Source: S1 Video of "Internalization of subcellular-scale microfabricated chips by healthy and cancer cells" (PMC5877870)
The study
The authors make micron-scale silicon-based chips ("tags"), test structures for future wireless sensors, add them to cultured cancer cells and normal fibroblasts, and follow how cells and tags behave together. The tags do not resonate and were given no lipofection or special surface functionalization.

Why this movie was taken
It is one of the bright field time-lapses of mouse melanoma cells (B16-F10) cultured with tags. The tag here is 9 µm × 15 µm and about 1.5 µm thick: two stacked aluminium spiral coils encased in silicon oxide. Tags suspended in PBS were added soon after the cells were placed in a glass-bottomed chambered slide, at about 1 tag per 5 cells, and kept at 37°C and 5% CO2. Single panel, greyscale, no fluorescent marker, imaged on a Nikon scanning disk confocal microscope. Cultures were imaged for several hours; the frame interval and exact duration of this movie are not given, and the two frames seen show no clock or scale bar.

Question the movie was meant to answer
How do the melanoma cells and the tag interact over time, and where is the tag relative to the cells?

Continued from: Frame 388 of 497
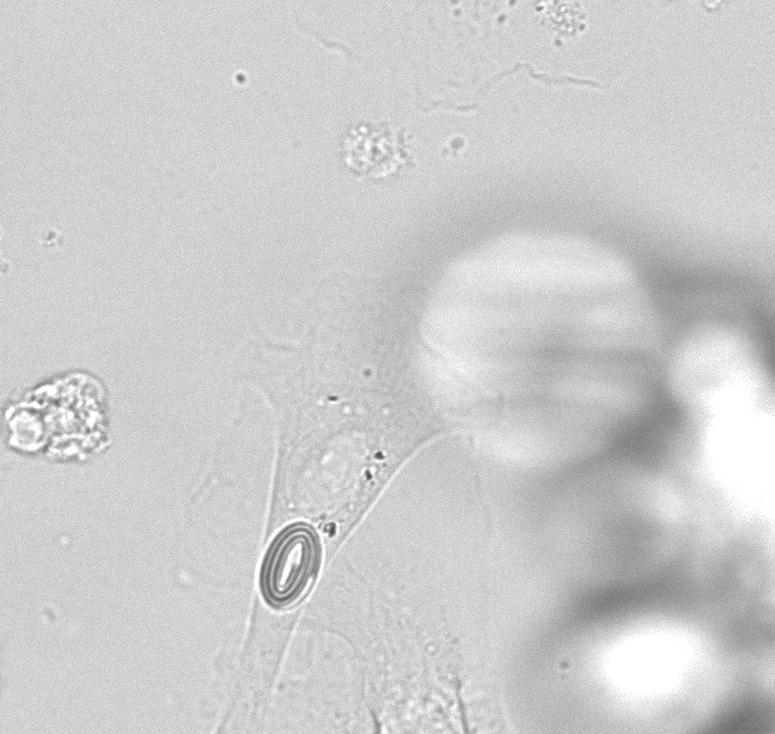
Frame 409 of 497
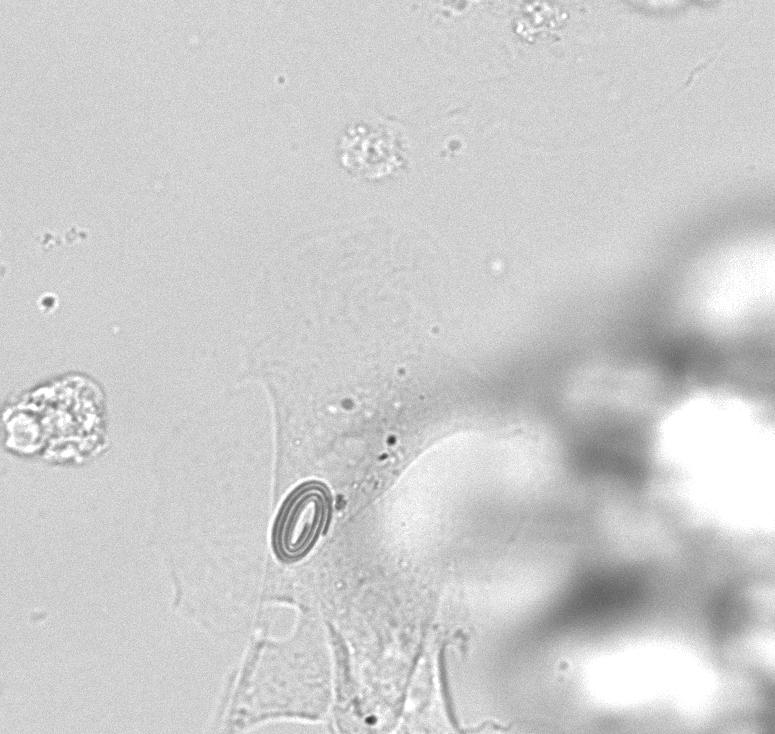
The melanoma cell is crawling in its nuclear direction again and drawing the tag forward with it. Beyond the nucleus the leading sheet spreads into a broad, rounded lamella with faint arc-like ruffles, probably from actin polymerization. The tag barely moves at first, then advances about half its length as the sheet enlarges, and slows again. This fits traction building at new adhesions before actomyosin hauls the rear along. The tag moves slightly farther than the granules beside the nucleus, so the gap closes a little as the rear compresses. It turns little, and the granule at its end travels with it, fitting either enclosure or firm seating on top.

Behind the tag, the stalk loses its clear outline as the granular neighbour's thin, textured margin pushes up close to the tag. The two cells probably overlap here, making it harder to assign membrane around the tag to one cell. No transfer is visible: the tag moves away from the neighbour's body, with its original cell.

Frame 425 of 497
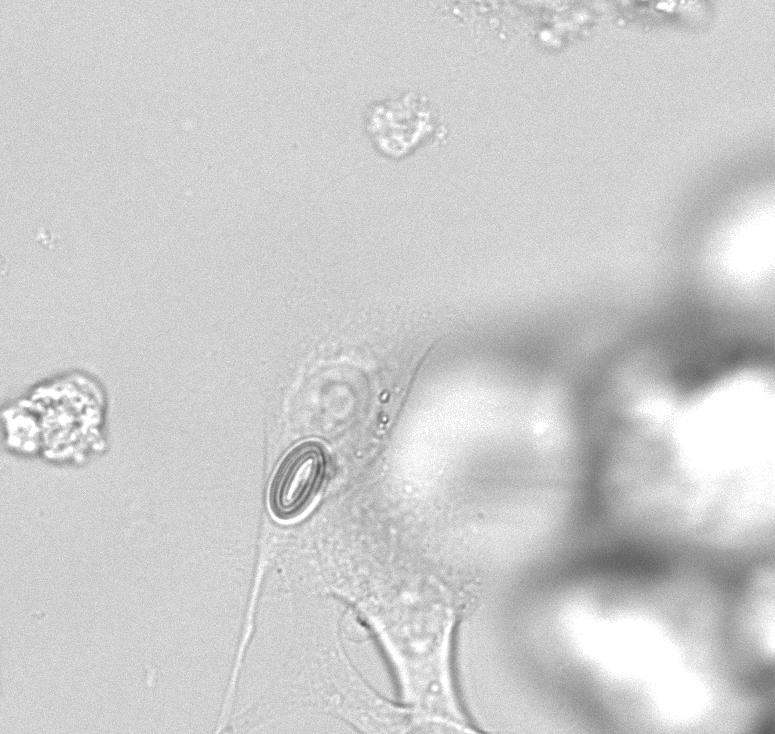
The melanoma cell hauls itself forward in its nuclear direction with the tag following close behind the nucleus. Tag and nucleolus both advance gradually by roughly half a tag length and keep nearly the same spacing, while the tag turns little and the dark granules beside the nucleus move forward too. The rear is therefore no longer being compressed toward the nucleus; nucleus and tag are carried as one unit, probably by actomyosin contraction acting behind the front adhesions. A tag held in a pocket or seated firmly on top would both behave this way, so enclosure remains unproven.

Behind the tag, one margin of the old stalk stands out as a long, thin strand, like a retraction fibre still anchored at its far end. The neighbouring cell advances as well: its nucleus and concave, taut flanks move toward the tag-bearing cell, with overlap still likely, but it does not take the tag.

The broad leading lamella comes and goes as the focal plane alternates between the thin sheets and the thicker body, so its absence now cannot be read as retraction.

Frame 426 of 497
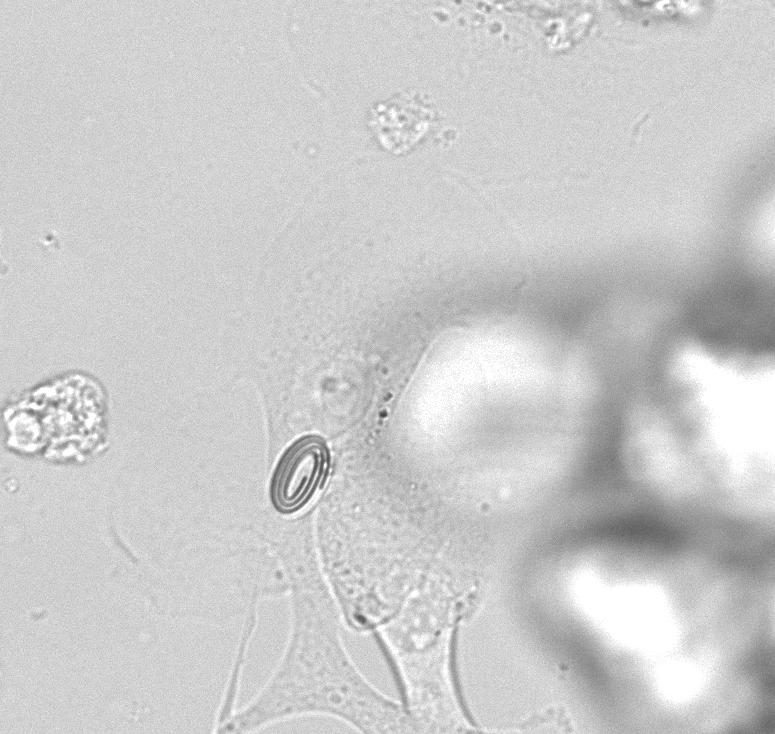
The melanoma cell has changed little in one frame, but a new focal plane shows that its leading lamella persists. The thin, arc-edged sheet again extends more than two tag lengths beyond the nucleus, too much to have regrown at this cell's usual pace. The cell therefore keeps its nuclear-side polarity, probably with actin polymerization and substrate adhesions still holding the sheet out.

The tag stays beside the nucleus, with almost no travel or turning. Its coils and the thin sheets are now sharp together, so the tag probably lies low in a flattened cell. That is compatible with enclosure, but the depth of focus is too coarse to exclude seating on top.

Behind the tag, a granular, concave-sided process with several anchored corners now stands out, reaching almost to the tag. It could be the old stalk or an overlapping neighbour, so ownership of the membrane there remains uncertain. A faint ruffle farther out on the strand's free side suggests that another thin sheet is spread there.

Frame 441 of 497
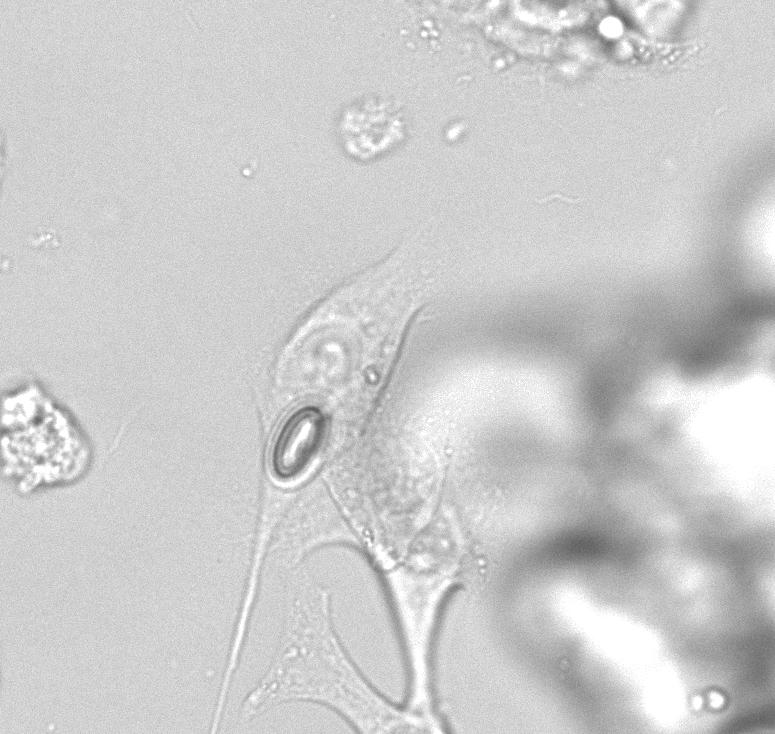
The melanoma cell draws its broad front into a narrow, tapered form while still advancing in the nuclear direction, with the tag following just behind the nucleus. The flank beside the nucleus pulls in and the front becomes a slanting point. Focus varies, but the narrower outline is also there when the tag's coils are sharp, so the sheet has probably really retracted or folded, through adhesion loss and actomyosin contraction.

The tag and nucleus advance together by about a third of a tag length, opposite to the slight drift of loose material. The tag hardly turns, and cell margins pass both its flanks, so it remains stable cargo, whether enclosed or seated on top.

Behind it, the granular, concave-sided process separates and leaves a clear gap beneath an arched margin. It therefore probably belongs to a neighbour, while the long strand now runs into the tag-bearing cell's rear as a taut tail. The overlapping neighbour's nucleus also moves forward as its own stalk narrows, but the tag stays with its original cell.

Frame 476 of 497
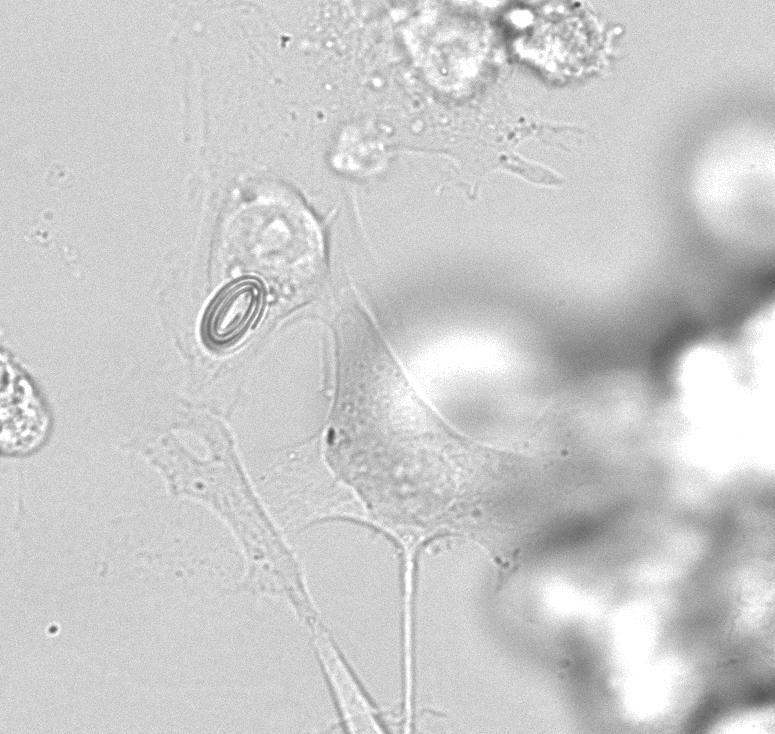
The melanoma cell loses its long tail and pulls its rear in, carrying the tag forward about one and a half tag lengths. The advance is fastest as the taut strand disappears, then slows and turns sideways, fitting adhesion failure followed by elastic recoil and actomyosin contraction. The tapered front also shortens. One front corner stays drawn out to a ragged remnant between concave, taut edges, then lets go late, so the thick body rounds up around the nucleus while faint, ruffled sheets spread past the tag's outer flank.

With the tail gone, the tag swings nearly crosswise, shows its coils more openly, then turns most of the way back. It stays against the nucleus, which travels a similar distance, so the tag is a pivoting but retained cargo. Its outer end now projects beyond the thick body over thin membrane, so enclosure remains unproven.

The overlapping neighbour flattens broadly, its stalk thinning to a strand and a narrow bridge still touching the tag-bearing cell. The concave-sided process of another cell lengthens into a lamella-tipped arm reaching toward the tag, but no handover occurs.

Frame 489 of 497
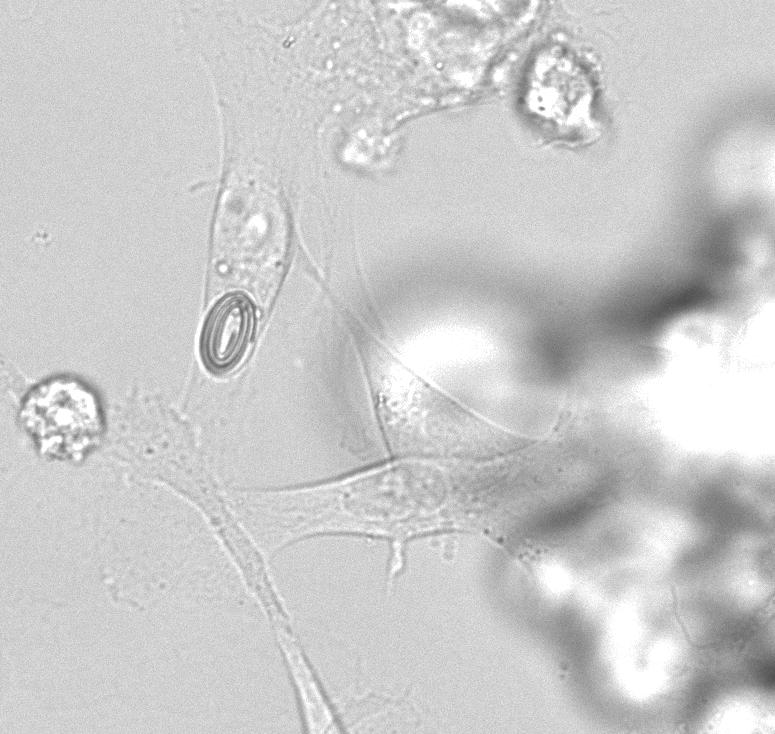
The melanoma cell re-elongates after its rounded recoil, with the tag drawn into its tapering rear. A long straight flank forms ahead of the nucleus, where a thin sheet stretches forward, and the thick body narrows. New front adhesions and actomyosin tension are probably pulling it out. The tag turns early to lie nearly along this axis, then holds that heading, while it slips rearward by about a quarter of its length. The nucleus hardly moves lengthwise, so a small gap opens between them, occupied by a vesicle. Both margins converge past the tag into a faint tail, so it no longer overhangs the thick body. This fits enclosure, but also firm seating on top.

The overlapping neighbour's strand stays taut, then lets go late and recoils quickly to a stub, fitting adhesion failure. Its body flattens into a concave-edged spindle, now distinct from a second overlapping sheet. The arm behind the tag fans out near an arriving rounded cell, without taking the tag.

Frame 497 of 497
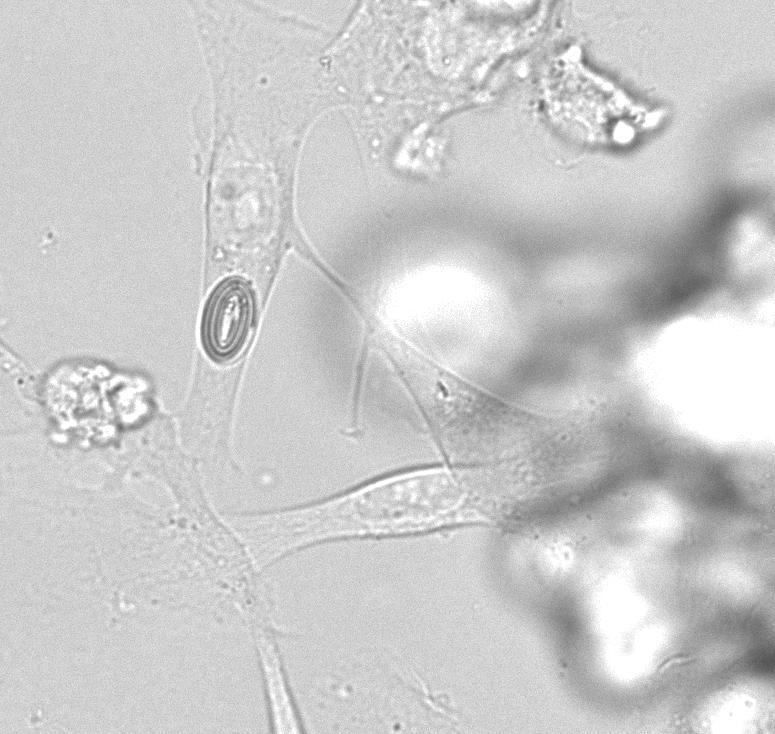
The melanoma cell ends the movie still crawling in its nuclear direction, with the tag as retained cargo behind the nucleus. Tag and nucleus advance gradually by about a sixth of a tag length, keeping nearly the same spacing, while the tag barely turns. Behind the tag, two thin margins now extend about a tag length further, tapering into a sheet. The tag thus lies within the cell's footprint, but tight seating on top is still possible.

The overlapping neighbour's triangular sheet draws away from the tag-bearing cell, leaving a bulb-tipped thin process, probably a retraction fibre, while its narrow bridge to that cell persists. The spindle-shaped neighbour absorbs its small spikes and smooths its flanks, suggesting adhesion release and cortical tension. The rounded cell at the arm's end becomes lobed, and another near the front elongates, possibly beginning to spread.

Across the movie, the tag goes from the flank to within the outline, pivots and travels with one motile cell, and is never handed over. Uptake is plausible, not proven.

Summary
A B16-F10 cell crawls by extending thin lamellae, probably through actin polymerization, gripping the glass, then contracting its body and releasing its rear. Here that machinery also handles a tag about two-thirds as long as the early cell body. No frame interval is given, so times are frame numbers.

At frame 1 the tag lies against the cell's flank, and by frame 37 the crawling cell tows it. By frame 99 cell material appears on the tag's outer side, and from frame 122 the tag lies inside the cell's outline, where it rolls and turns. The cell reverses polarity between frames 214 and 267, retracts a tail by 326, and forms a taut column by 338. From about 388 it crawls in its nuclear direction. The tag first closes a little on the nucleus (409), then follows it at nearly constant spacing (425, 441). Loss of another tail by 476 carries both forward quickly. At 497 the elongated cell still holds the tag just behind its nucleus. Neighbours spread and overlap the cell, but none takes the tag.

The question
The movie answers this partly. It clearly shows a lasting association: one cell keeps the tag through repeated shape changes and stays motile without visible harm. The tag begins at the flank (frames 1–37), enters the cell's outline (99–122), and later rides beside the nucleus (267, 425, 497).

Uptake is the likelier reading, because cell material appeared beyond a tag that first formed the cell's edge, and margins later run past both its flanks. Dark granules also cross the tag's face (frames 152, 330), so cytoplasm overlaps it, above or below. In z-sections of another melanoma cell from the same study, a tag has labelled cell material on both sides. But here the tag's end overhung the thick body at frames 214 and 476, and bright field cannot separate a sealed compartment from firm seating on the upper surface. Internalization is therefore not proven for this cell.

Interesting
1. The tag stays near the nucleus, yet the spacing sometimes changes (closing by frame 409, opening by 489). Both may simply share the thick cell centre, or dynein may pull a tag-containing compartment inward, as it does for large phagosomes in macrophages [PMC5719076]. I am confident of the proximity, unsure of the cause. Test: label membrane, nucleus and microtubules in 3D, then inhibit dynein or depolymerize microtubules.

2. The tag repeatedly turns toward the cell's long axis as the body narrows (frames 214, 364, 489), and swings crosswise as the rear recoils after tail loss (between 441 and 476). It may passively report squeezing by the cortex. Moderately sure, from one cell. Test: track tag and cell angles in many cells, with and without blebbistatin.

3. A particle that lay still on the glass for over 300 frames begins to move as the lamella reaches it (338), and is carried about 0.8 tag length to the nucleus's front by 388. Capture and rearward actin flow may be how cargo, including the tag, is gathered. Confident of the movement, moderately of the cause. Test: beads on lamellae with labelled actin, with and without Arp2/3 inhibition.

4. A dark granule often lies against the tag's end (frames 267, 338, 409). It could be a melanosome or lysosome fusing with a tag compartment, or merely crowded there. Low confidence. Test: LAMP1 and melanosome markers with a membrane label, comparing tag-free cells.

